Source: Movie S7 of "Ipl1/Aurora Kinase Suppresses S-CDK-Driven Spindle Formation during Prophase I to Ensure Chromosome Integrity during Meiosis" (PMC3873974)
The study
The authors ask what Ipl1 does during meiotic prophase I, and when the DNA damage response (DDR) is active, using mutants, fixed cells and live imaging of SK1 diploid budding yeast put into sporulation medium at 30°C.

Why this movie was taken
It shows ipl1-mn dmc1Δ cells. Ipl1 is depleted in meiosis (also written ipl1-md), and deletion of DMC1 leaves meiotic double-strand breaks unrepaired, which robustly induces the DDR. A separate movie shows the dmc1Δ control. Tub1-GFP marks tubulin; H2B-mCherry marks chromatin (nuclei). Panels: top left, 594 channel (H2B-mCherry); top right, 523 channel (Tub1-GFP); bottom right, merge with tubulin green and chromatin magenta; bottom left, empty except for the scale bar (5 µm). Images are maximum intensity projections of cells in a microfluidic chamber. The printed clock runs from 0 to 3 h over 19 frames (about 10 min apart); the text gives the imaging period as 8–11 h of the meiotic time course.

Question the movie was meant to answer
How are tubulin and nuclear DNA organised in these cells, and how, if at all, do they change over three hours?

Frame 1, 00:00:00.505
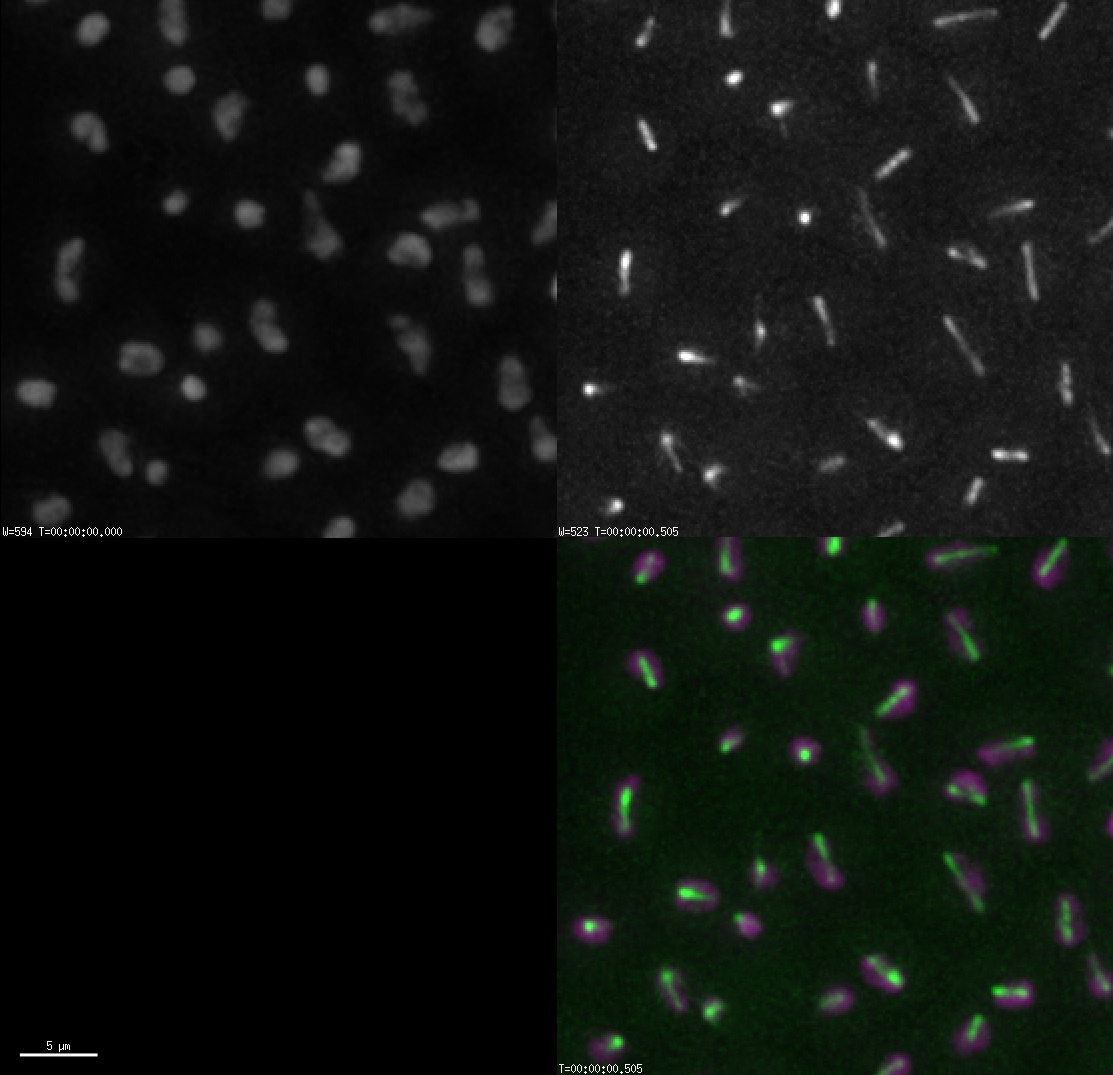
These are SK1 diploid yeast about 8 h into meiosis, each with a nucleus that stays enclosed in its envelope. Microtubules grow from spindle pole bodies (SPBs) embedded in that envelope. In prophase I the duplicated SPBs normally stay side by side, so tubulin forms one focus with a few radiating microtubules, while homologs recombine. Without Dmc1, double-strand breaks persist, and in other work the DDR then holds Ndt80 and the cyclins it drives in check, arresting cells before spindle assembly. Aurora kinase Ipl1 is removed here as well, to test whether that arrest still keeps microtubules and chromosomes in a prophase configuration.

Many cells already have a bar of Tub1-GFP, roughly 2–4 µm long, running through the chromatin. This is probably a bipolar spindle with separated SPBs, although without an SPB marker a microtubule bundle from one pole cannot be excluded. Other cells have a bright focus, some with a faint tail, as expected for unseparated SPBs or a spindle seen end-on in projection. H2B-mCherry is generally one connected mass per cell, often lobed or stretched along the bar, so the DNA has not clearly divided. The small round nuclei may belong to cells at another stage. One frame cannot tell whether these bars are stable.

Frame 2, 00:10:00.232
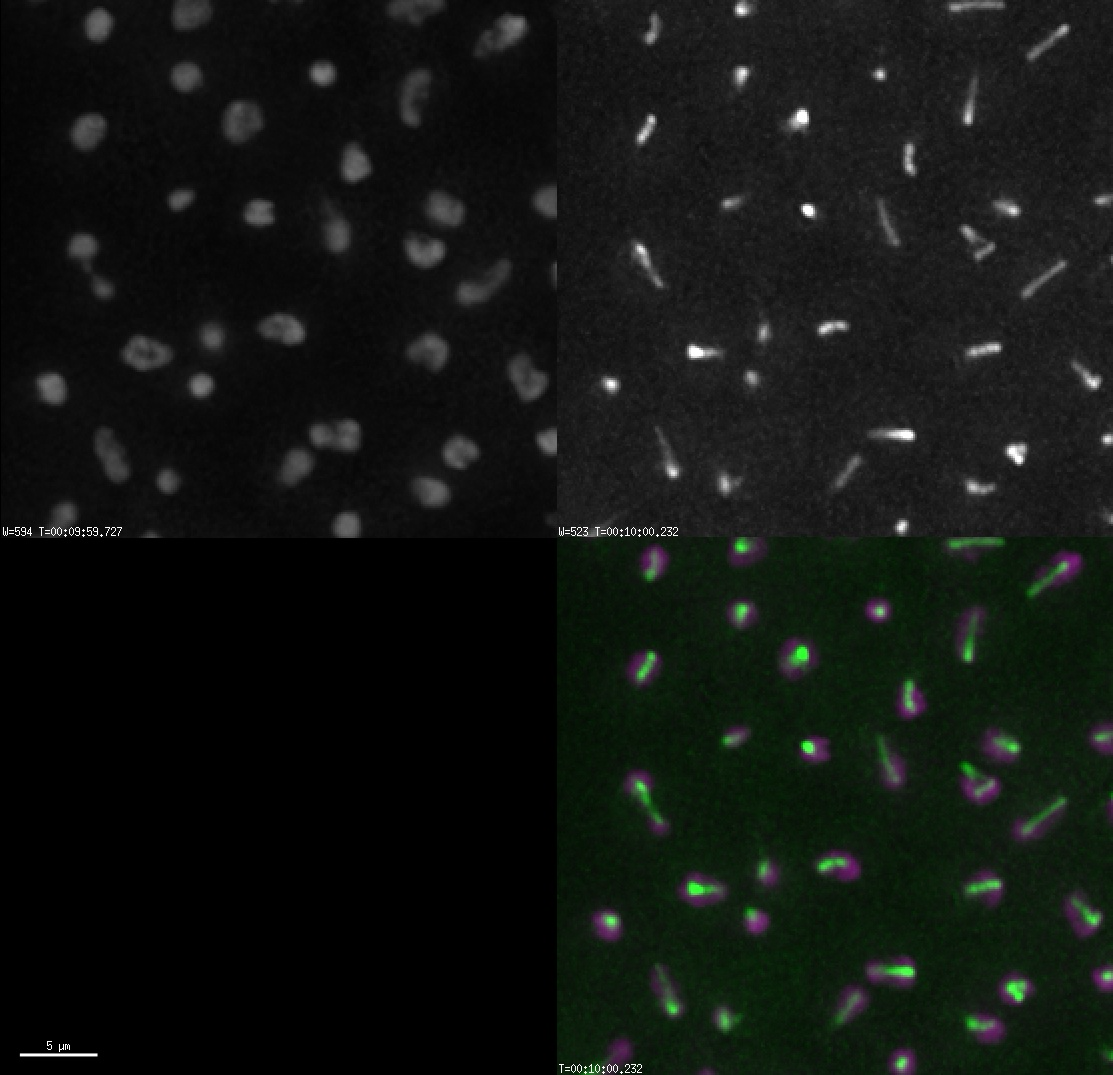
The cells are repeatedly remodelling their microtubules without completing a division. In one cell, H2B-mCherry has drawn into two unequal lobes joined by a thin neck with the tubulin bar running through it, so the array is probably stretching or constricting the nucleus. This is not yet segregation, because the lobes remain connected. Elsewhere the change runs the other way: one bar falls from about 4 to 2 µm as it reorients and its stretched nucleus becomes compact, and another cell shows a similar change. Tilting of the array within the projection could mimic some of this shortening.

Other arrays bend, and the one that was already angled forms a clear V. This weakens my reading of the bars as mainly rigid bipolar spindles. Bundles spreading from poorly separated SPBs, or cytoplasmic microtubules pulling on the nuclear envelope, would also fit. If some are spindles, they are unstable ones, not steadily elongating as in anaphase. Several foci persist largely unchanged, so behaviour differs between cells.

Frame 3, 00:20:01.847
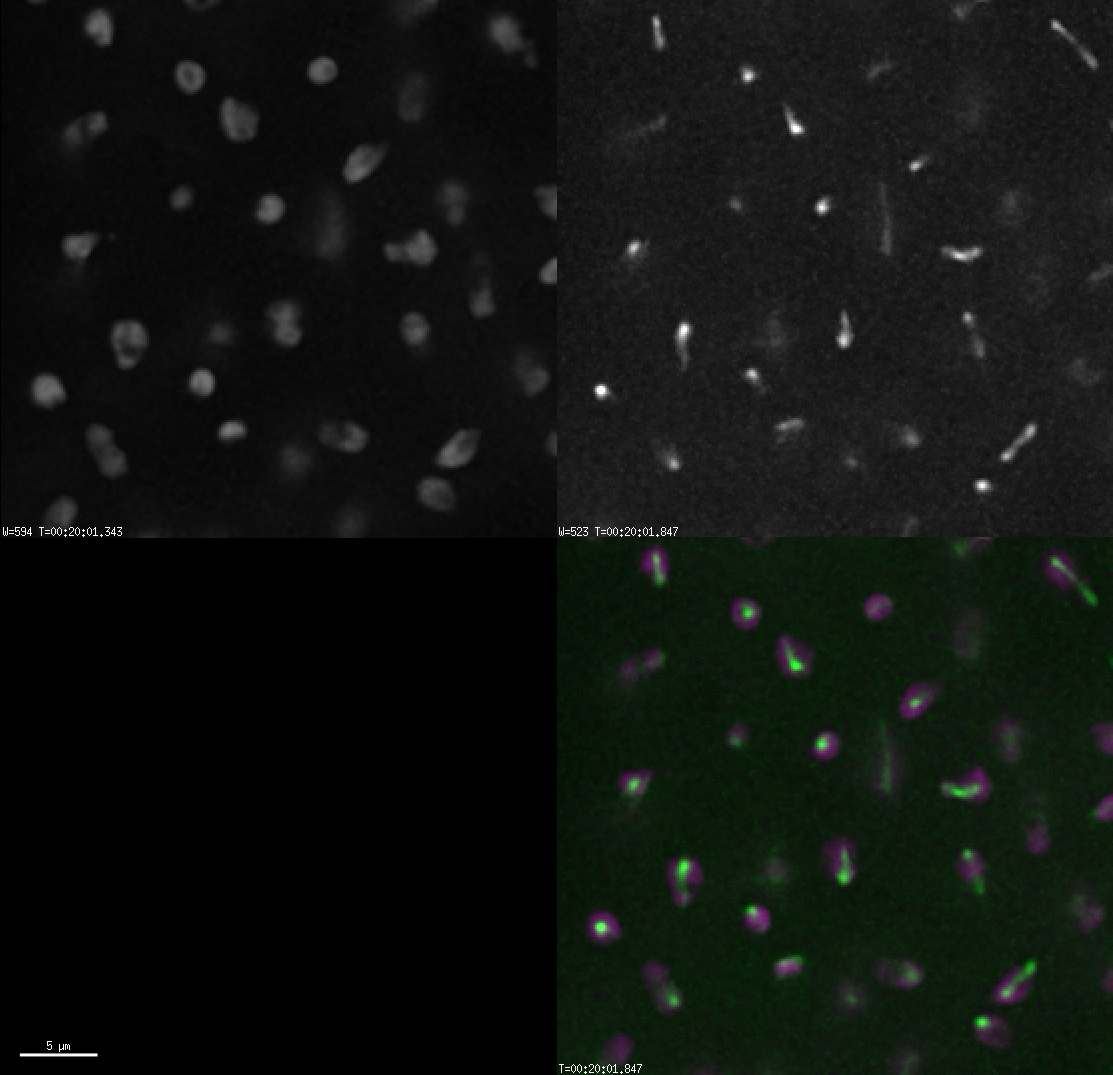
The microtubule arrays keep switching between compact and extended forms, and the nuclei follow. A cluster of tubulin foci has become a bar about 3 µm long, with its chromatin drawn out alongside, and a bright focus elsewhere has grown a tail. Conversely, a short bar has become a focus. The clear V has opened into a shallow arc, with a narrower chromatin lobe along one arm.

The dumbbell nucleus now shows one main mass around a compact focus. Probably the stretched nucleus recoiled as its array shortened, which fits deformation rather than segregation, although several nuclei have blurred out of focus and the second lobe could have too. Dimmer tubulin is therefore not evidence of disassembly.

Some bars project past the main chromatin mass. That suits microtubules outside the nucleus, or a spindle stretching an envelope finger with little DNA; neither marker distinguishes these. No cell shows clear, lasting chromatin division.

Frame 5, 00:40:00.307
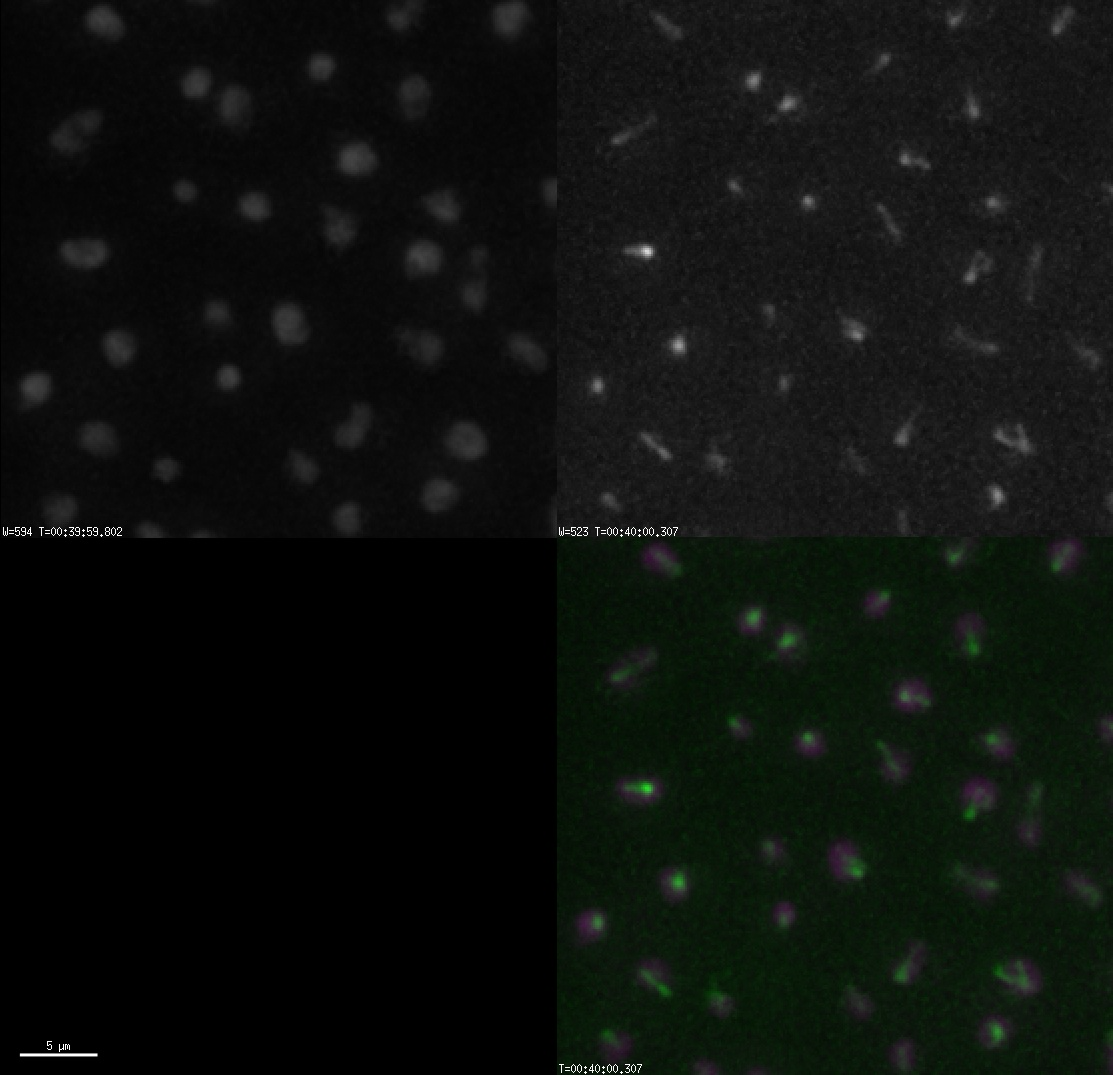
The cells go on rebuilding their arrays, and some nuclei part into two chromatin masses and then rejoin. The former dumbbell is one compact mass in focus at 30 min, so its lobes came back together instead of segregating. In another cell, a bar about 4 µm long at 30 min links the main H2B-mCherry mass to a smaller one roughly 2.5 µm away, with little chromatin between them; by 40 min the array is shorter and the chromatin single. A third nucleus stays two-lobed along its bar at both times. Probably a spindle, or another rigid bundle, stretches an envelope that stays closed and lets it recoil on shortening; anaphase would not reverse.

Some arrays take shapes a single straight spindle cannot explain. One bar about 3 µm long becomes a closed triangle by 30 min, then a branched V, while its elongated nucleus rounds up, so several bundles probably diverge or cross in projection. The shallow arc passes through a short hook to a small, irregular array at the edge of a nucleus that has lost its narrow lobe. Elsewhere a compact focus grows a tail along its elongating nucleus.

The arrays do not progress together, and no chromatin separation lasts, consistent with continued arrest. Dimmer, softer signal at 40 min suggests focus or bleaching, not microtubule loss.

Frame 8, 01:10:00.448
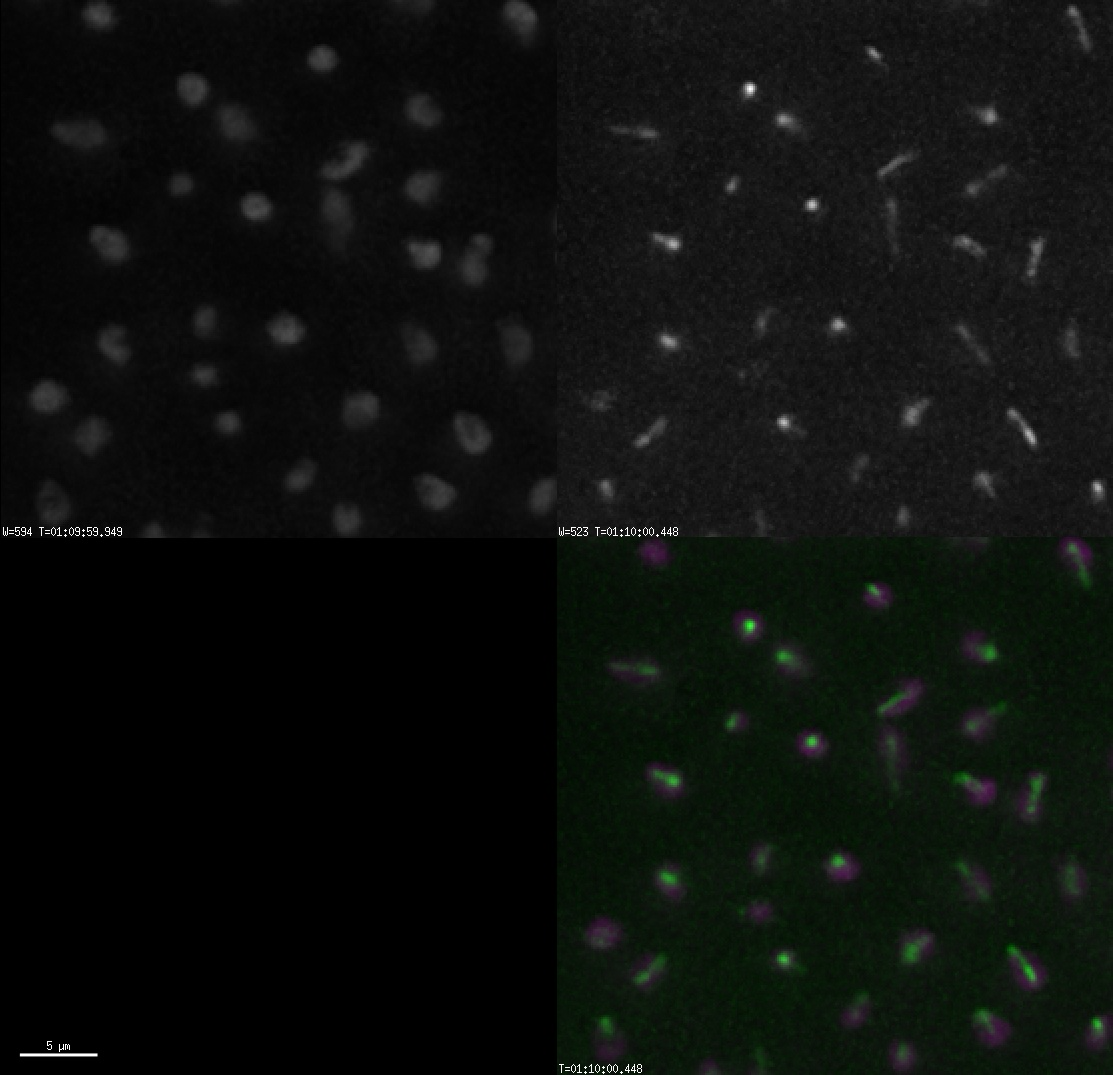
The cells are still cycling between extended and collapsed arrays, and no nucleus has completed a division. In the cell with the branched V, the array stays angled at 50 min, becomes a bar with a small side loop by 60 min, and is a single bar about 2.7 µm long by 70 min, its nucleus now oval along it. Separate bundles have probably aligned, collapsed together or partly depolymerised.

Extension can be fast: a short, kinked array becomes a roughly 3.5 µm bar within one 10 min interval, stretching its round nucleus, then shortens somewhat while the chromatin stays elongated. Nuclear shape therefore need not recoil at once. Another array extends at 50 min and is a compact focus by 70 min, with its nucleus rounded. This reversibility argues against anaphase.

The nucleus that was two-lobed along its bar stays so. Its smaller lobe is about 2.5 µm from the main mass at 60 min, joined by weak chromatin signal, and nearer to it at 70 min, so the two parts move apart and together without letting go. Several bars still overshoot the H2B-mCherry mass. Signal is only slightly sharper than at 40 min, so both focus and bleaching may still account for the earlier dimming.

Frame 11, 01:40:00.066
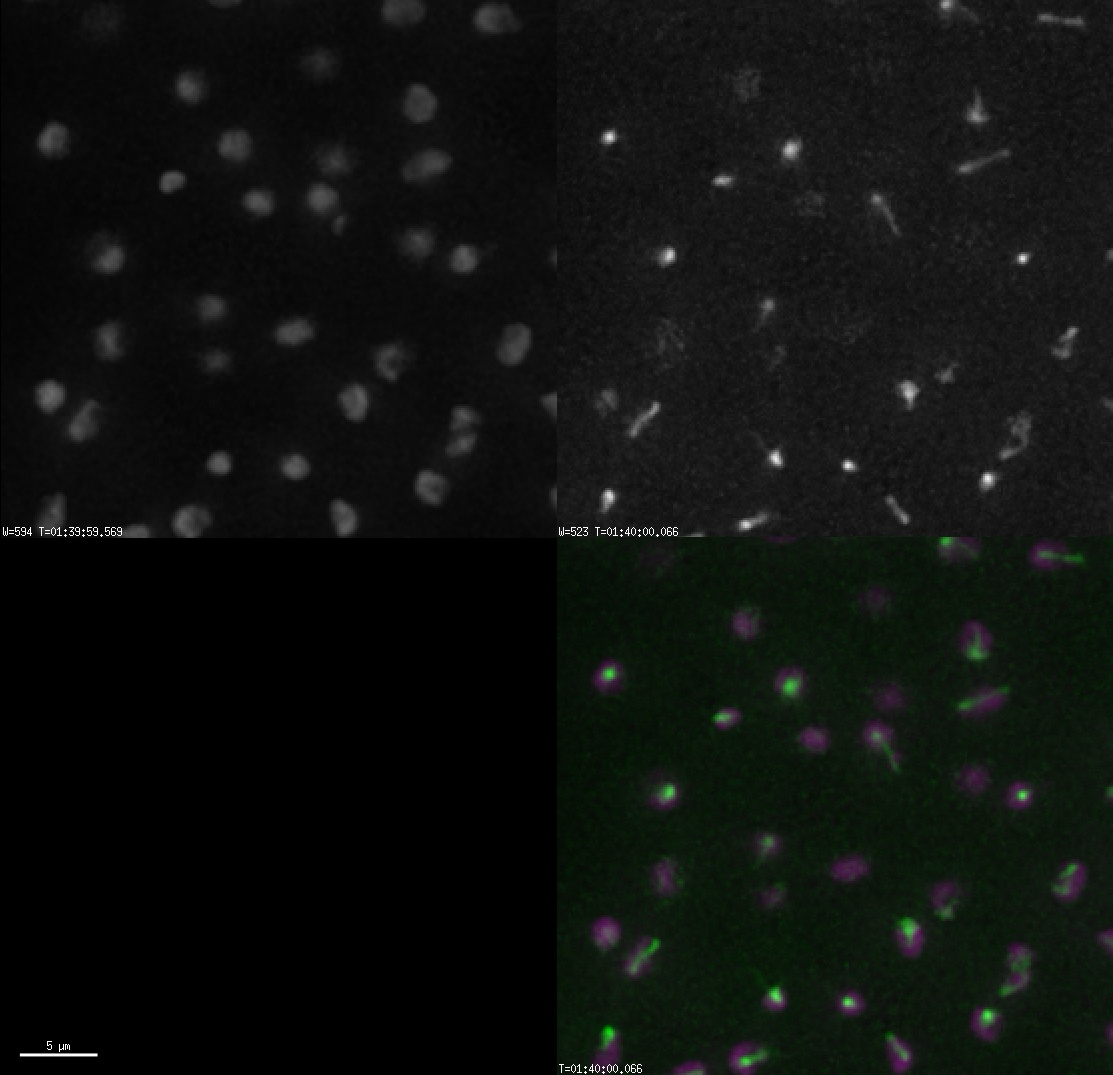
Several cells have now lost their compact tubulin focus, a state not clear before. In at least four nuclei with a bright focus at 70 min, Tub1-GFP becomes only a faint, speckled haze or falls near background, one within 10 min, others by 100 min. Their H2B-mCherry mostly remains as bright as before, so focus alone is a less convincing explanation here. Their microtubules have probably depolymerised or dispersed, without the chromatin dividing.

The long-lived two-lobed nucleus comes back together. At 80 min its two unequal chromatin masses still lie along a thin, uneven array; by 90 min there is one round mass with only faint tubulin, and by 100 min a bright focus in a compact nucleus. Collapse of the array and reunion of the chromatin thus go together, as expected if microtubules held the lobes apart. Meanwhile another array lengthens to about 3 µm along an oval nucleus, and a straight bar shortens, hooks and frays into an irregular loop over a nucleus now split into two lobes about 2 µm apart.

One array runs from a focus in a compact nucleus to a small chromatin patch about 2 µm away. This may be DNA pulled into an envelope finger, with a thin neck. Such unequal masses do not look like normal anaphase, but unequal segregation cannot be excluded.

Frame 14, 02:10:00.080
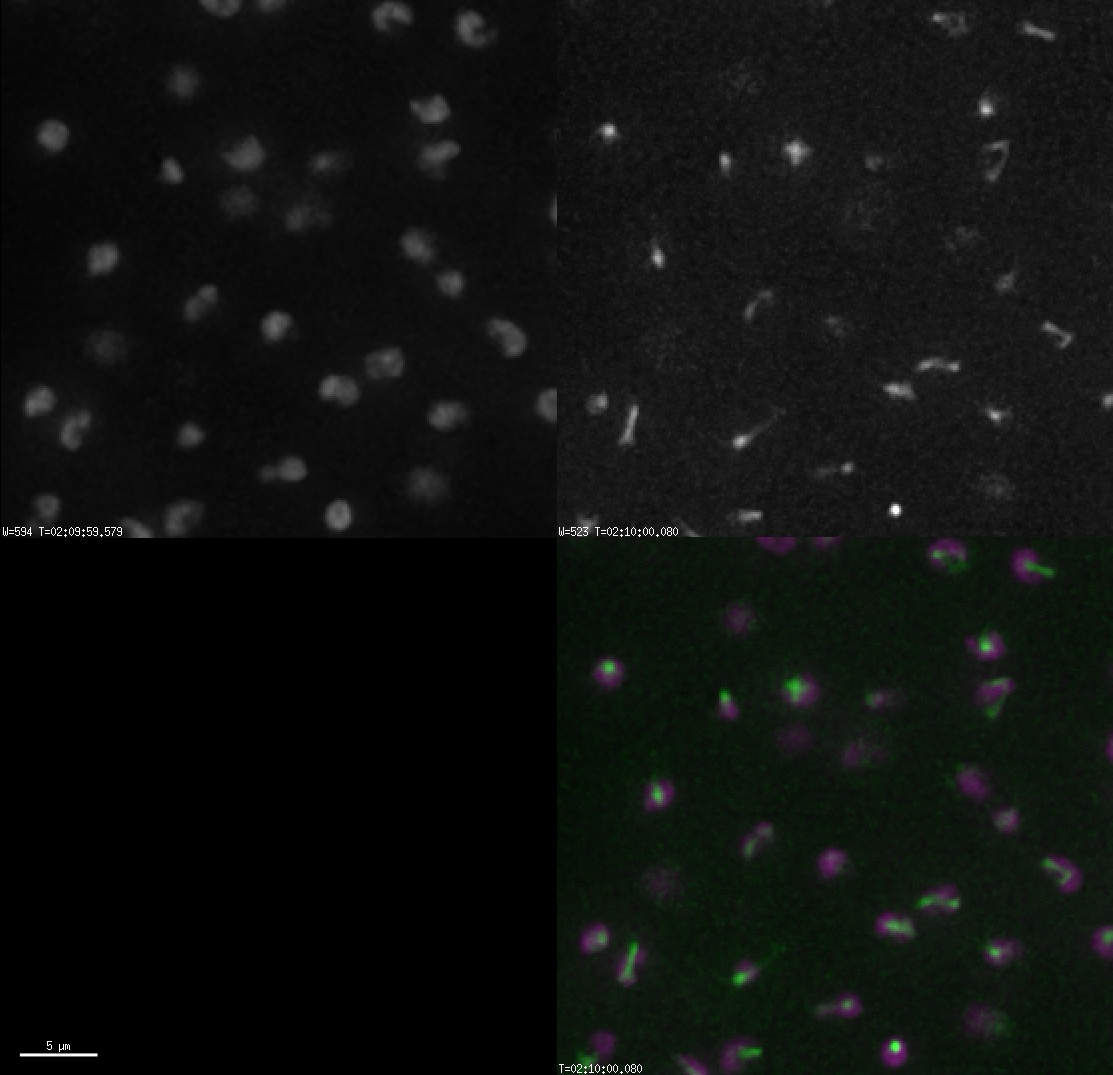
The cells can rebuild arrays after losing them, so the haze at 100 min was not a terminal state. In three hazy cells a bright focus or short bar returns by 110 min, and all three are hazy again at 120 min. Two of these keep bright, fairly sharp nuclei, which suggests their microtubules released tubulin and regrew; the third has drifted out of focus.

Whole excursions take about 20 min. One cell goes from focus to a roughly 2.5 µm bar and back. A neighbour briefly shows two bright ends, then a bar, then a tailed focus. The paired ends suggest SPBs can separate into a short, unstable bipolar spindle. Elsewhere a straight bar opens into a triangle, and another collapses into an intense focus in a round nucleus.

Chromatin parting reverses too. The nucleus that was split under the looped array is one mass by 110 min. Within the same 10 min a small lobe springs from a round nucleus; its tip reaches nearly 3 µm from the main mass at 120 min, with tubulin running the whole way, and is drawing back at 130 min. The earlier patch stays about 2 µm from its nucleus, linked by an angled array, until both blur. None of this resembles balanced segregation. One tail extends well past a compact nucleus, probably a cytoplasmic bundle.

